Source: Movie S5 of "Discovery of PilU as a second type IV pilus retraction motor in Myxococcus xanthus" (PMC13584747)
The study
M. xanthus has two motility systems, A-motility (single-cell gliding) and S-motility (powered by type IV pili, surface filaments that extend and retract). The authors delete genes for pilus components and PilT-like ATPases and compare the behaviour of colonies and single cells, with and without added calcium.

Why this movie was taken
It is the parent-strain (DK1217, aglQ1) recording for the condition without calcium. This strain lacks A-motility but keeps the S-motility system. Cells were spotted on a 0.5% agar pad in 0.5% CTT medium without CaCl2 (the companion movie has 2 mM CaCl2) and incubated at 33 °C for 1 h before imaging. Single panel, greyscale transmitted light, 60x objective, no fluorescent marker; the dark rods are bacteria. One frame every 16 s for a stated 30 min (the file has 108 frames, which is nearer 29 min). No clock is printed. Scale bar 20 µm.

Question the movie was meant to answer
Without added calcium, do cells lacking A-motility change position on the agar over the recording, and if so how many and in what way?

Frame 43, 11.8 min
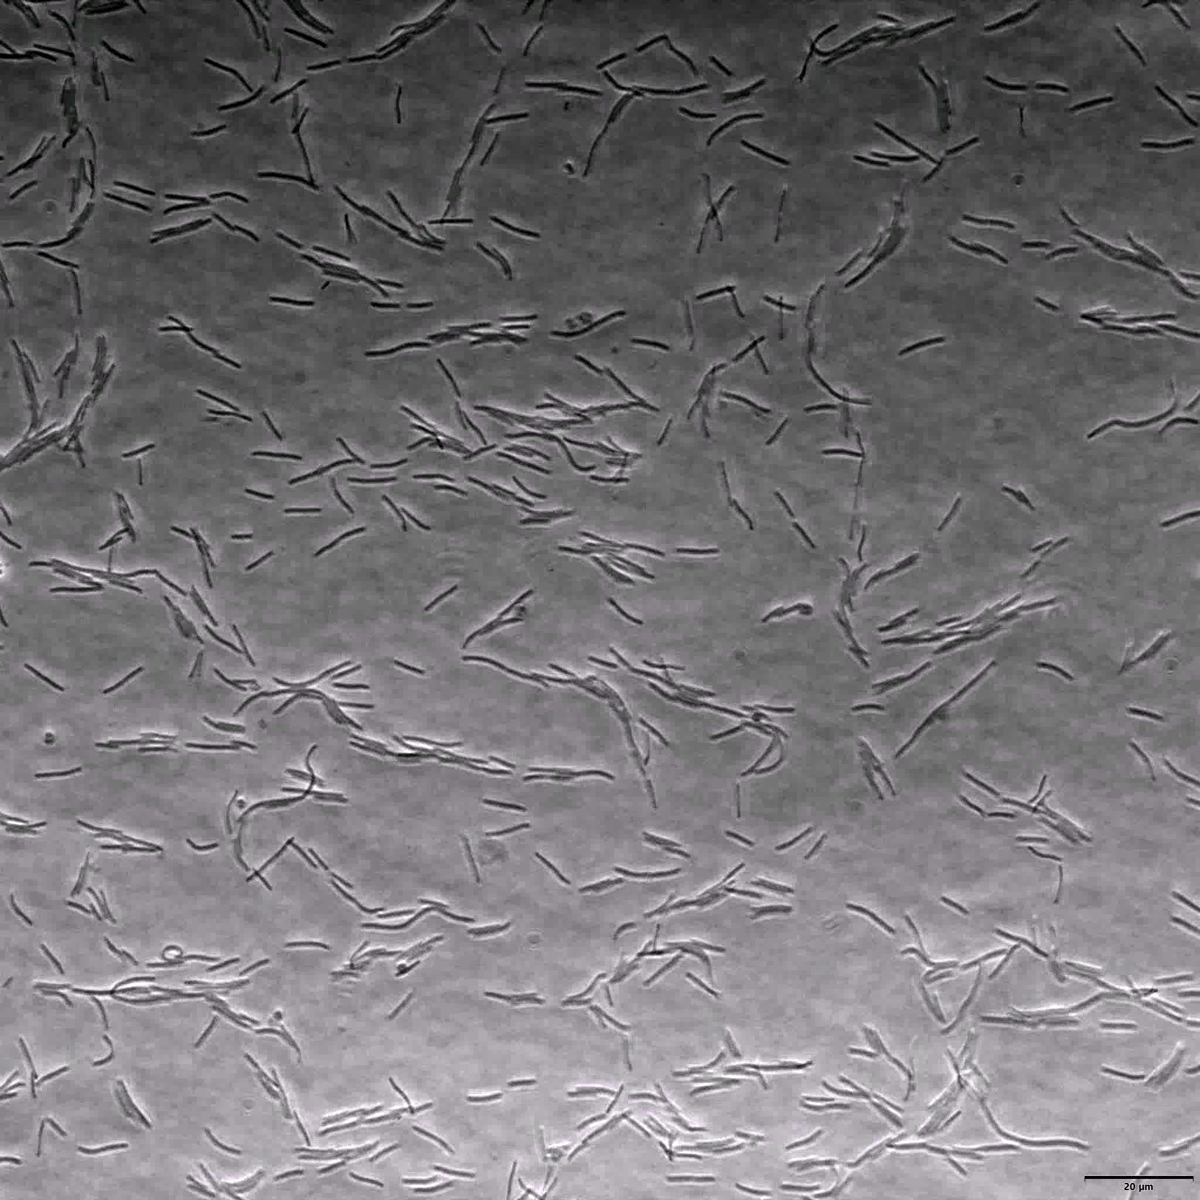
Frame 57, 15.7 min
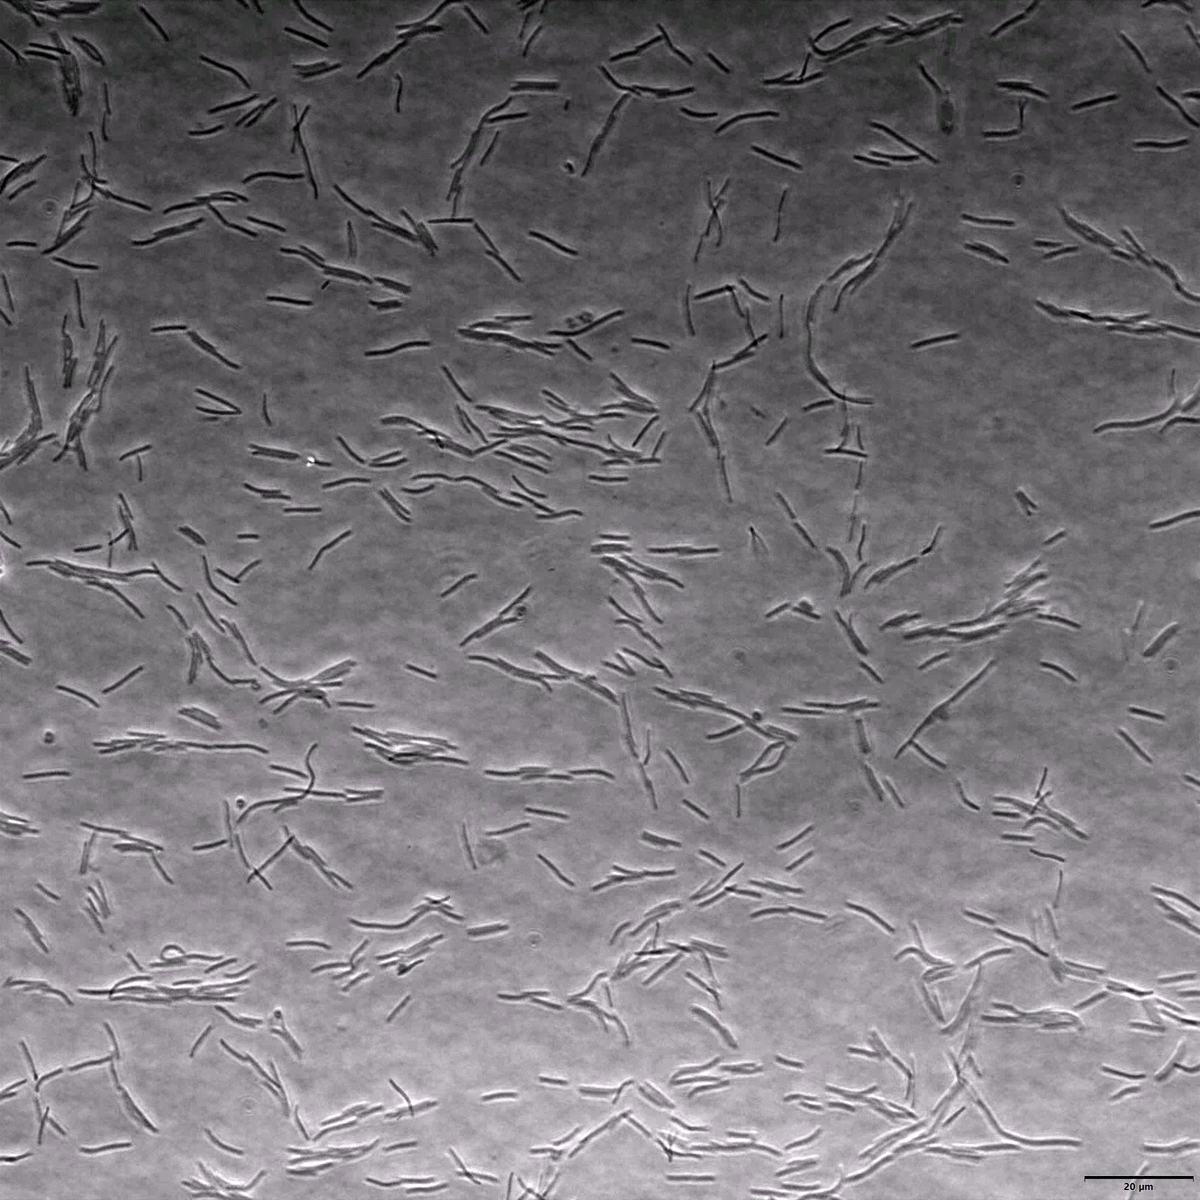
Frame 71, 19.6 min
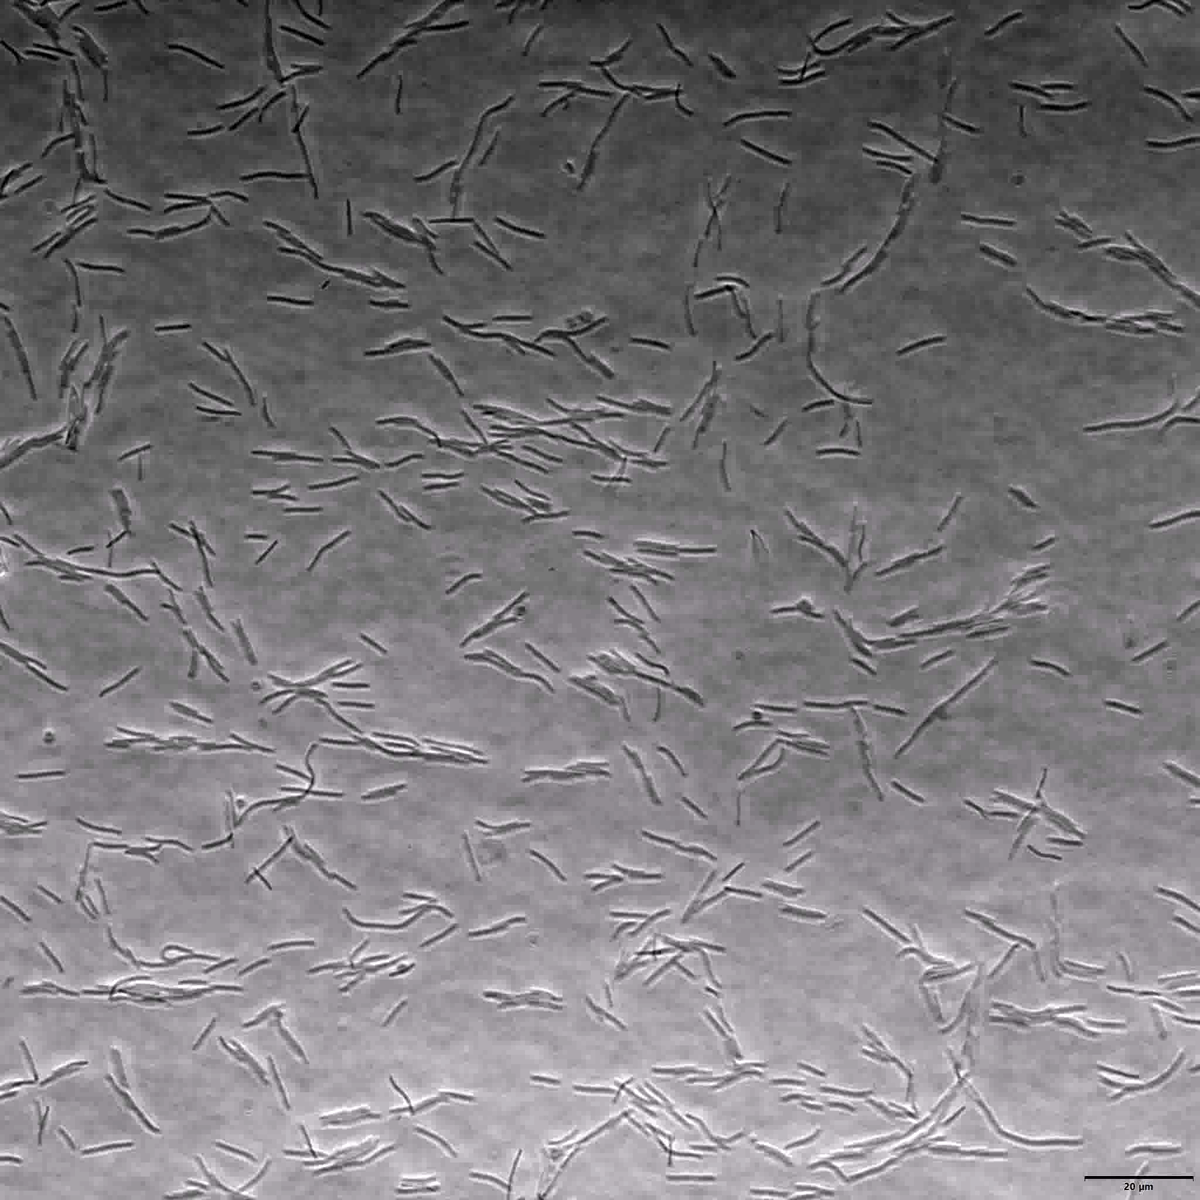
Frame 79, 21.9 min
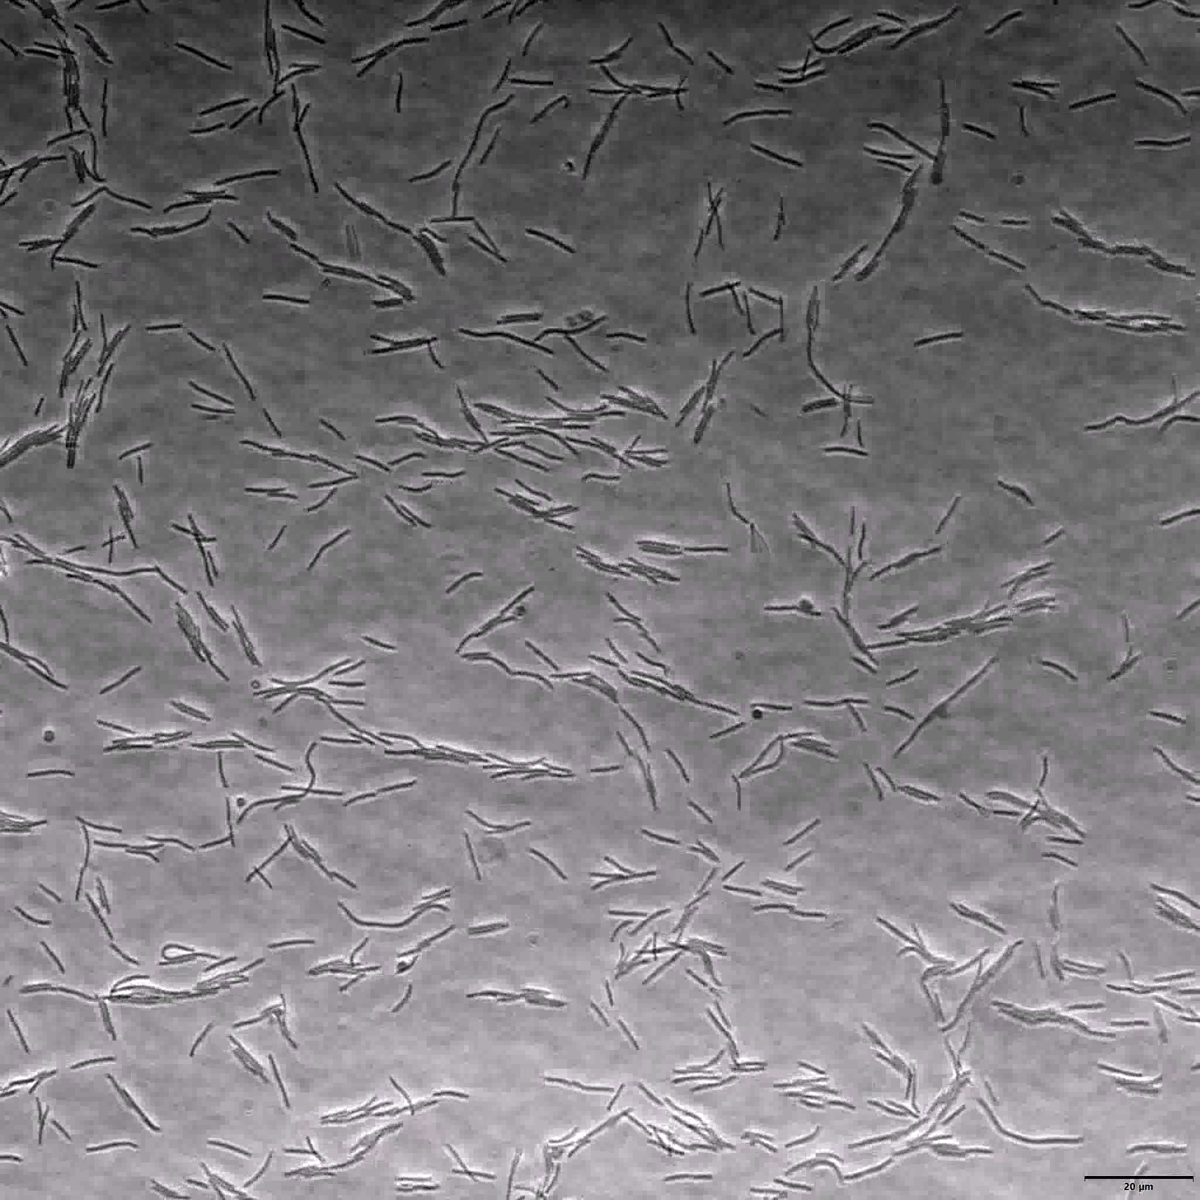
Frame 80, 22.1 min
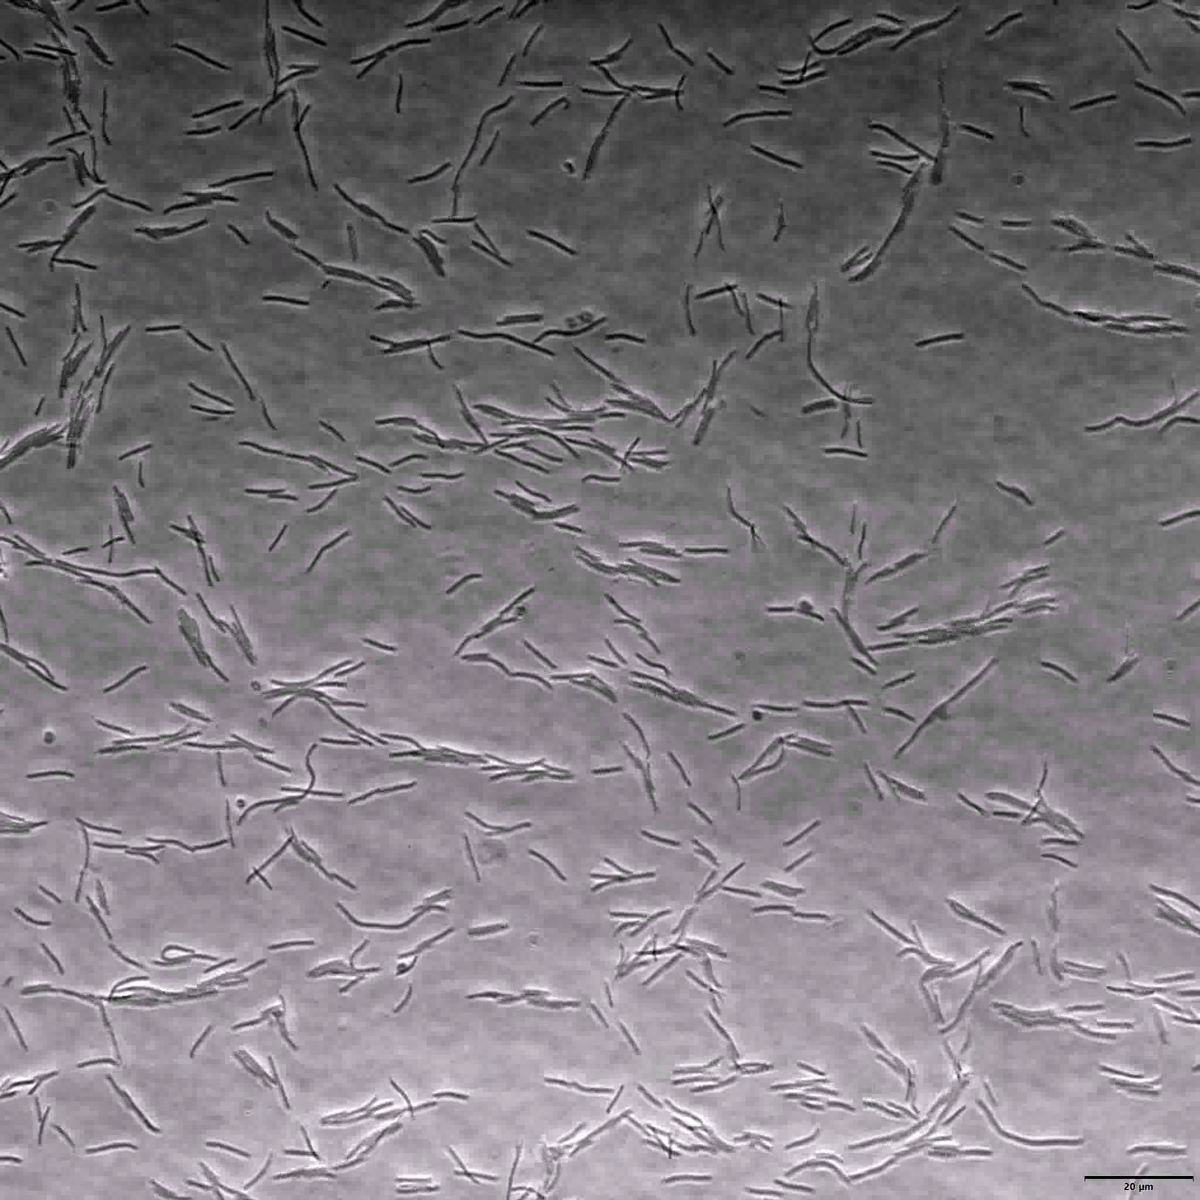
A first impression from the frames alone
A lone, nearly stationary cell bends and straightens repeatedly. This cell barely changes position, but its shape does. It is straight at the start, curled at about 8.4 min, straight again by 9.3 min, curved at about 16 to 22 min, straighter at 23.0 min and arched at 23.8 to 25 min. It is S-like at about 28.9 min and U-shaped with the opposite curvature at 30.0 min. No neighbour visibly touches it, so pushing by another cell is unlikely. Pulling at a free leading pole should straighten a rod, so repeated bending suggests that part of the cell is stuck while a pole is pulled sideways or back toward the body, or that both poles pull. Such stalled cells would be active yet scored as non-movers by displacement.

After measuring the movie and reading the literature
Lone bacterium shuttles and bends, not stuck
A lone soil bacterium that looked stuck and flexing was in fact travelling back and forth along one line by more than its own length, and on all four visits to one end of that line its front half bent to one side.

Not tested: pili, slime and agar relief were not imaged, and the repeated pose has no chance control. What follows is motion and shape only; the cause is inferred.

The first reader saw a lone, nearly stationary M. xanthus cell bend and straighten, and read it as a stalled cell flexed by its pili. The shape changes are real: one isolated rod is straight, hooked, straight, hooked the other way, straight, hooked for a long time, arched, then S- and U-shaped. Midlines in 108 of 108 frames give net bends from about -64 to +71 degrees. Drift is below 0.7 um.

It is not stationary. Its centre covers 8.6 um along its axis, more than its 7.5 um length, with six turning points. It keeps returning, so stills make it look parked. On 4 of 4 visits to the upper-right end it bends over 30 degrees, mainly in the upper-right half; at the lower-left turning points it is bent at 1 of 3. This fits a leading pole turning off a straight stretch and a reversal drawing the body back.

Several measurements fit less well. Of 44 strongly bent frames, 16 (frames 85-101) are away from that end, with curling of the other pole and little travel, and 19 fall in a pause (frames 58-79), though the bend is held there rather than repeated. Local anchoring for part of the record is not excluded.

Across movies, median bend range is 41 degrees in the parent without calcium (72 tracks) and 52 with calcium (84), against 10-12 in four mutant movies (24, 49, 67 and 61 tracks). That is one movie per condition, tracks are not unique cells, and fitting errors occur. Bending therefore goes with an intact pilus system in these movies. It does not simply follow movement: pilU tracks travel a median 1.47 um and bend little, and travel and bend correlate weakly within the parent (0.25, 0.44). Few parent tracks were stalled: 2 of 72, of which 0 bent over 35 degrees, and with calcium 4 of 84, of which 1 did. This gives no support for a common class of active non-movers, but cannot exclude a rare one.

The hooked pose of frame 8 recurs at frames 60-66 within about 0.3 um, on 2 of 4 visits. A trail or a fixed agar feature could do this.

The source passages count moving cells and do not discuss bending; Fig. 6 could not be opened. On-track lone pilus motility and trail following are known. Times are nominal. Verdict: real shape changes, mistaken stall, probably ordinary reversing pilus motility.

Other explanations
(a) Stalled, anchored cell flexed by its poles (first reader): about 15% as the main account, more plausible for frames 84-101 alone. For: those frames, and the held bend in the pause. Against: travel exceeds one length; the longest stall does not flex; in the parent without Ca 2 of 72 tracks moved under 0.8 um and 0 of 2 bent over 35 deg. With Ca it is 4 of 84 and 1 of 4 did (43 deg range; not checked by eye). These stalled counts are small, so they cannot exclude rare flexing non-movers. (b) Both poles pulling at once: about 3%; untested, but the source introduction states unipolar pili. (c) Passive flexing: about 2%; most pilA and pilT tracks stay rigid. (d) Tracking error: not for the target, whose bends of both signs are visible, but it affects population numbers: static mutant rods gave false ranges of 73-119 deg in a check. (e) Identity switch: <1%.

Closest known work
Nearest opened: PMC4731782 (passages). Same: isolated A-S+ cells move by type IV pili, and EPS-pilus binding is proposed to keep them 'on track'. Differs: methylcellulose on polystyrene; it states isolated A-S+ cells are not motile on agar, whereas lone parent cells here move on an agar pad (as the source also reports). PMC4881031 (passages): trail and furrow following. Same: path reuse. Differs: interstitial colonies, not a lone shuttling cell in the passages read. PMC7519303 (abstract only): pili form at one pole at a time and switch on reversal. Source PMC13584747 (passages): movement counts. Left as new: only the descriptive detail of one cell re-entering one bent pose.

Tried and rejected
First tracker jumped to a compression halo after frame 54, replaced. 8-bit overflow lost the cell, redone in floating point. First turning-point routine returned nothing, rewritten. My first draft placed strong bends only at the upper-right end; the frame list (16 of 44 elsewhere) contradicts that and it was withdrawn. Bend-range outliers over 50 deg: pilA without Ca 1 of 24, pilT 2 of 67, pilU 3 of 61, pilA with Ca 2 of 49. The 5 in pilA and pilT were viewed: 1 cell that rounds up or lyses, 1 piece of debris, 3 static rods with fitting errors; the 3 in pilU were not viewed. Fitting error was not measured in the denser parent movies, so their medians may be inflated; 3 other parent tracks were viewed. Mutant travel was not drift-corrected. Re-entry also gave 1 false positive in pilA with Ca (debris).

